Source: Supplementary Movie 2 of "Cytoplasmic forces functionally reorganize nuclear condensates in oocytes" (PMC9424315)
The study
The authors ask whether forces made by the cytoskeleton in the cytoplasm of growing mouse oocytes affect condensates (membraneless compartments) inside the nucleus, such as nuclear speckles, Cajal bodies and nucleoli. They use live imaging, drugs, mutants and simulations.

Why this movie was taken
It is part of the basic description of the physical nature of nuclear speckles. A live, fully grown oocyte ("SN" stage, before meiotic division) was injected with RNA for SRSF2-GFP, a nuclear speckle marker. The legend gives no drug treatment or mutation. The single panel shows part of the nucleus in what appears to be inverted grey scale, so darker means more SRSF2-GFP: compact dark bodies are speckle droplets, and the fainter grey is dissolved SRSF2-GFP in the nucleoplasm. Stream imaging of one z-plane at 37 °C, one frame every 0.5 s, for 50 s (clock in mm:ss). A droplet can therefore move in or out of focus. Images were smoothed for display. Scale bar 5 µm.

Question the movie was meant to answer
How do speckle droplets behave over tens of seconds, in number, size, shape and position?

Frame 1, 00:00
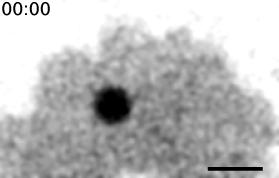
The nucleus of this fully grown mouse oocyte holds its splicing factors in two exchanging pools, and at the start SRSF2-GFP is split between one large condensed speckle and a dilute nucleoplasm. SRSF2 is an SR-family splicing factor. In other cells, speckles store and supply such factors, held together by many weak protein and RNA contacts, with molecules swapping in and out within seconds to minutes. In SN oocytes, chromatin has gathered around the nucleolus and transcription is largely silent, and speckles are fewer, larger and rounder than at the earlier NSN stage (PMC11982682).

The speckle in this plane is about 3.5 µm across, compact and nearly circular, as expected if surface tension rounds a liquid-like body, although one still image cannot prove fluidity. The fainter SRSF2-GFP around it ends at a lobed, indented nuclear border. Actin-driven cytoplasmic agitation is known to deform this envelope in growing oocytes, so these indentations probably reflect such forces, though a still frame cannot show motion. The pale gap at the lower edge is probably the rim of the nucleolus, which excludes SRSF2-GFP in other SN nuclei of this study, although another fold in the border is possible.

The recording tests whether the droplet holds its shape and place or wanders, deforms, fuses or splits. A droplet above or below this plane would be missed for now.

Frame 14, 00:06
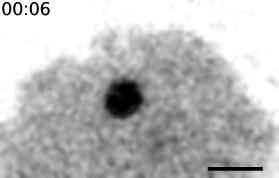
The nuclear border is in motion on a timescale of seconds, and the speckle travels within it. The left-hand lobe of the nucleus pushes outward by roughly 1.5 µm, the notch beside it becomes shallower and the right shoulder smooths out, while the right flank draws in by up to about 1 µm. The nucleus may therefore be shifting bodily as well as changing shape. This supports the earlier suggestion that the folds are being actively reshaped, probably by actin-driven agitation in the cytoplasm, though the source of force is not visible here.

The speckle jitters for the first two seconds, then travels fairly steadily from about 2 s onward, ending about 1.2 µm from its start. It moves opposite to the shifting border, so simple translation of the whole nucleus does not explain both. Stirred nucleoplasm may be carrying it; thermal diffusion alone seems less likely for so large a body in a viscous medium, but one path cannot decide.

The speckle remains single, about 3.5 µm wide and near-round. Its small edge irregularities and paler interior spots are close to frame-to-frame flicker. A very faint SRSF2-GFP haze appears about 5 µm away from about 4 s, possibly another speckle out of focus. The lower pale gap vanishes by about 2 to 3 s; a nucleolus tilting or sliding out of the plane and a border fold would both do this.

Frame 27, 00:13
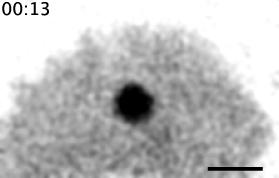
The nucleus keeps remodelling its border while the speckle moves in steps. The speckle barely shifts until about 7 s, drifts sideways until about 10 s, steps deeper into the nucleus by 11 s, then almost stalls, for a net displacement near 1 µm. The notch beside the left lobe fills mainly between 8 and 10 s, overlapping the sideways drift, while the speckle again moves away from that side. That timing is compatible with border deformation stirring the nucleoplasm and carrying the droplet, but it does not establish cause. The pauses argue against steady drift of the whole oocyte.

The speckle survives this agitation as one near-round body, still about 3.5 µm wide. Its cohesion and surface tension probably suffice to hold it together. Its pale interior spots come and go, so they show no stable substructure. Faintly enriched SRSF2-GFP persists below and beside it, most simply a second speckle lying out of focus. The large speckle's travel shortens the distance between their centres from about 5 µm to about 3.6 µm by 12 s, close to the spacing expected of touching neighbours if they lay at one height; because the patch is so blurred, it is probably still above or below the plane.

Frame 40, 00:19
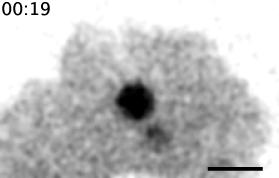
A second, fainter SRSF2-GFP body becomes recognisable beside the large speckle, so this nucleus probably holds at least two condensates. The hazy patch noted earlier strengthens from about 16 s, peaks near 18 s at roughly twice its contrast of 15 s, and persists to 19 s, about 2.6 µm across. It strengthens where the haze already lay, so a droplet drifting partly into the focal plane explains its blurred edge and weak signal better than new condensation. Fission is unlikely, as the large speckle keeps its 3.5 µm width and no bridge is resolved; nor have the two fused.

The large speckle moves only about 0.3 µm net, although the nuclear border reshapes strongly. A cleft opens at the top from about 15 s, and between 17 and 19 s the upper left lobe bulges while the flank beside it retracts, by nearly 2 µm since 15 s. This weakens a simple link between local border movement and droplet displacement; stirring may depend on where and in which direction the envelope moves. The distance between the two speckles also stays almost fixed, near 3.6 to 3.8 µm.

The lower pale gap has returned as a smooth arc, as the rim of a round, SRSF2-free nucleolus shifting through this plane would look.

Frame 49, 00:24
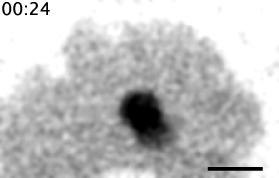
The two speckles have come into contact and appear to begin fusing. The large speckle drifts about 0.6 µm toward its neighbour by 23 s, while the neighbour stays roughly in place and strengthens into a rounded body nearly 3 µm across, probably because more of it enters the focal plane. The pale strip between them fills in at about 22 to 23 s. Within the next second, the dense SRSF2-GFP core extends into the contact zone, leaving one lopsided body about 1.5 times longer than wide with no resolved gap.

This is what early coalescence of liquid-like droplets should look like, with a neck widening under surface tension. However, the neighbour's far side is still blurred, so one droplet sliding over the other remains possible. Relaxation to a single sphere would settle it. The two had sat at nearly the same lateral spacing for about ten seconds, so a change in height, bringing both into one plane, may have been as important as the final sideways approach.

The nuclear border keeps remodelling: the cleft at the top persists, the left lobe pushes outward by about 1 µm and more of the probable nucleolus comes into view below. Nucleoplasmic stirring probably helped bring the droplets together, although the movie does not show this directly.

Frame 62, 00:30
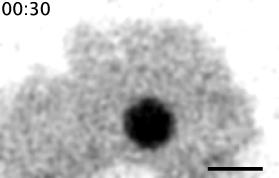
The two speckles complete their fusion, and the merged droplet relaxes into a near-perfect circle, which is the test I was waiting for. The lopsided body at 24 s is compact and ovoid by 25 s, still slightly elongated at 26 s and round by 27 s. It then stays round and single through 30 s. One droplet passing behind another would not be expected to leave a single larger circle, about 4.5 µm across against 3.5 µm before. Combining spheres of 3.5 and 3 µm would give about 4.1 µm, so the partner was probably underestimated while out of focus.

Rounding within about four to five seconds of contact shows liquid behaviour: surface tension pulls the shape inward, while internal viscosity sets the pace. SRSF2-GFP fills the product without a visible seam.

The nuclear border keeps changing, with its right flank retracting, yet the product drifts only slightly and does not deform lastingly. Surface tension therefore appears to outweigh the local stirring.

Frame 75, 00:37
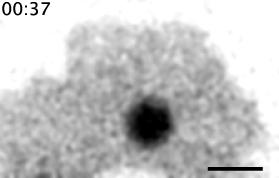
The fused speckle is stable: it stays single and near-round, with no sign of splitting back. This is expected once surface tension has removed the excess surface left by fusion, since a single sphere exposes less interface than two. Its apparent width shrinks from about 4.5 to 4 µm and its upper margin softens by 36 to 37 s, probably from slight vertical drift that leaves a smaller cross-section in the plane rather than SRSF2-GFP leaving the droplet.

The droplet also holds its lateral place within about 0.2 µm. Fusion need not be the reason, because the unfused speckle had already become nearly this still between about 13 and 19 s. The larger body should meet more drag, but a width only about 1.3 times greater changes drag little, so weaker local stirring is at least as likely. The nuclear border is still active, though: a narrow cleft isolates the upper left lobe at 31 to 32 s and fills by 34 s, while the left lobe sinks slightly.

The pale gap below persists throughout with a smooth, arched outline, which favours the nucleolus. It remains separated from the speckle by more than a micrometre of nucleoplasm, so the two are not visibly in contact here. Recurrent enriched SRSF2-GFP at the lower left limit of view could be another speckle, but it is not resolved.

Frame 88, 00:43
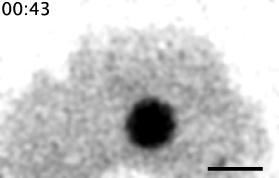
The fused speckle stays a single, relaxed droplet, so fusion looks like a stable outcome about 20 s after contact. Its apparent width, smallest near 3.9 µm at 37 to 38 s, recovers to about 4.5 µm by 40 s as the soft margin sharpens, and it is near-round throughout. This quick recovery supports vertical drift out of and back into the focal plane over loss of SRSF2-GFP. Its sideways shift is only about 0.1 µm.

The nuclear border keeps moving. The whole upper margin draws in by up to about 1 µm from about 39 s, the upper left shoulder is worn back mostly in the last two seconds, and the far left flank retracts, while the right flank changes little. The droplet thus stays put while the border moves, but that border lies more than 4 µm away, so any push may have died out across the intervening nucleoplasm.

A tiny SRSF2-GFP spot, under 1 µm, becomes clear from about 39 to 40 s near the lower right of the nucleus. A fainter spot flickered close to this place earlier, so a small speckle coming into focus is more likely than new condensation. The enrichment at the lower left has gone, probably by moving out of view or focus.

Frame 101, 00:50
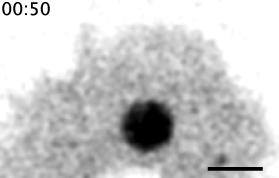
The nucleus ends the recording with its fused speckle still a single, near-round liquid droplet about 27 s after contact. It measures about 4.5 µm across and shows no lasting elongation, so surface tension and cohesion continue to outweigh the stirring around it. The paler patches in its upper left come and go, so they do not indicate a remnant of the fused partner.

The droplet creeps about 0.3 µm, drifting sideways and then sinking slightly after 48 s, which is a little more than in the last two intervals. Meanwhile the border retracts by up to about 3 µm along the far left flank, a cleft leaves a narrow projection at the upper left, and the visible nuclear section continues to shrink. The envelope is thus still being deformed, so waning agitation of the border is not an obvious reason for the droplet's small movements. The unfused speckle had a similarly quiet spell before contact, so larger drag alone is not needed to explain them.

The tiny SRSF2-GFP spot fades and returns in nearly the same place without clear growth, favouring a small speckle crossing the focal plane over new condensation. It stays over 7 µm from the large droplet. The movie therefore shows mobile, rounding speckles and one fusion, but does not identify the driving force.

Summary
SR-family splicing factors in this silent SN nucleus are shared between dilute nucleoplasm and dense speckles; weak protein and RNA contacts are known to hold such speckles together elsewhere. SRSF2-GFP first shows one near-round speckle, about 3.5 µm wide, which moved in steps totalling about 2 µm until 13 s and then almost stalled. Meanwhile the nuclear border swelled, folded and retracted by up to 2 µm within seconds, probably pushed by cytoplasmic actin. A second speckle, a faint haze from about 4 s, came into focus from about 16 s. The two met at 22 to 23 s, formed one lopsided body by 24 s and rounded by 27 to 28 s. Surface tension would drive this by reducing exposed interface. The product, about 4.5 µm across, stayed single and near-round to 50 s, moving only 0.1 to 0.3 µm per interval after 30 s, while the border kept deforming. A pale, arched region below, which grew in view from about 22 s, is probably the nucleolus. A tiny SRSF2-GFP spot, probably a small speckle, flickered early and was clear from about 40 s.

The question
Over tens of seconds, speckle droplets wander, meet, fuse and round up. The movie answers clearly for shape and size: the near-round droplet at 13 s, the lopsided one at 24 s and the larger round one at 30 and 50 s show liquid-like coalescence. It answers partly for position: the droplet alternates travel and near-stillness both before and after fusion, but one path cannot separate stirring from diffusion. It answers partly for number: two became one locally, but a single plane misses other speckles. There is no fission. One event in one oocyte, without a perturbation, neither gives a fusion rate nor shows that cytoplasmic force drove it.

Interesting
1. The fused speckle rounds within four to five seconds. Its elongation decays with a time constant near 2 s, or roughly 0.5 s per µm of size. This could mean low viscosity relative to surface tension. I am confident of fast rounding, less so of the value, because the partner was out of focus. Fast volumetric imaging of many fusions, with FRAP, would test it.

2. The speckle's slowing begins about ten seconds before fusion. Mean squared displacement over 2 s is about 0.25 µm² until 13 s, 0.035 µm² from 13 to 20 s, and 0.024 µm² after 30 s. A 1.3-fold wider droplet should gain only about 1.3-fold drag, so drag cannot explain the main drop. Weaker local stirring, an interaction with the partner before contact or simple chance remain possible; contact with the probable nucleolus is not seen. In another control SN oocyte of the study, an unfused speckle travelled nearly 8 µm and then slowed without fusing. Confidence is moderate that fusion is not the main cause. Tracking speckles of many sizes alongside inert beads and a nucleolar marker would separate these.

3. The upper left border is repeatedly indented, with a recess at 24, 37 and 50 s, whereas the right flank is generally smoother. This could mark a softer envelope region or stronger local forcing. In the study's comparison movie, the border of one control SN nucleus fluctuated by about 0.5 µm, against under 0.1 µm in an FMN2-/- nucleus lacking the actin nucleator and in a Taxol-treated one, consistent with cytoplasmic forcing but based on single oocytes. Confidence in a special upper left region is low to moderate, since SRSF2-GFP only outlines the envelope. Imaging lamin with actin or cytoplasmic vesicles in 3D would show which.

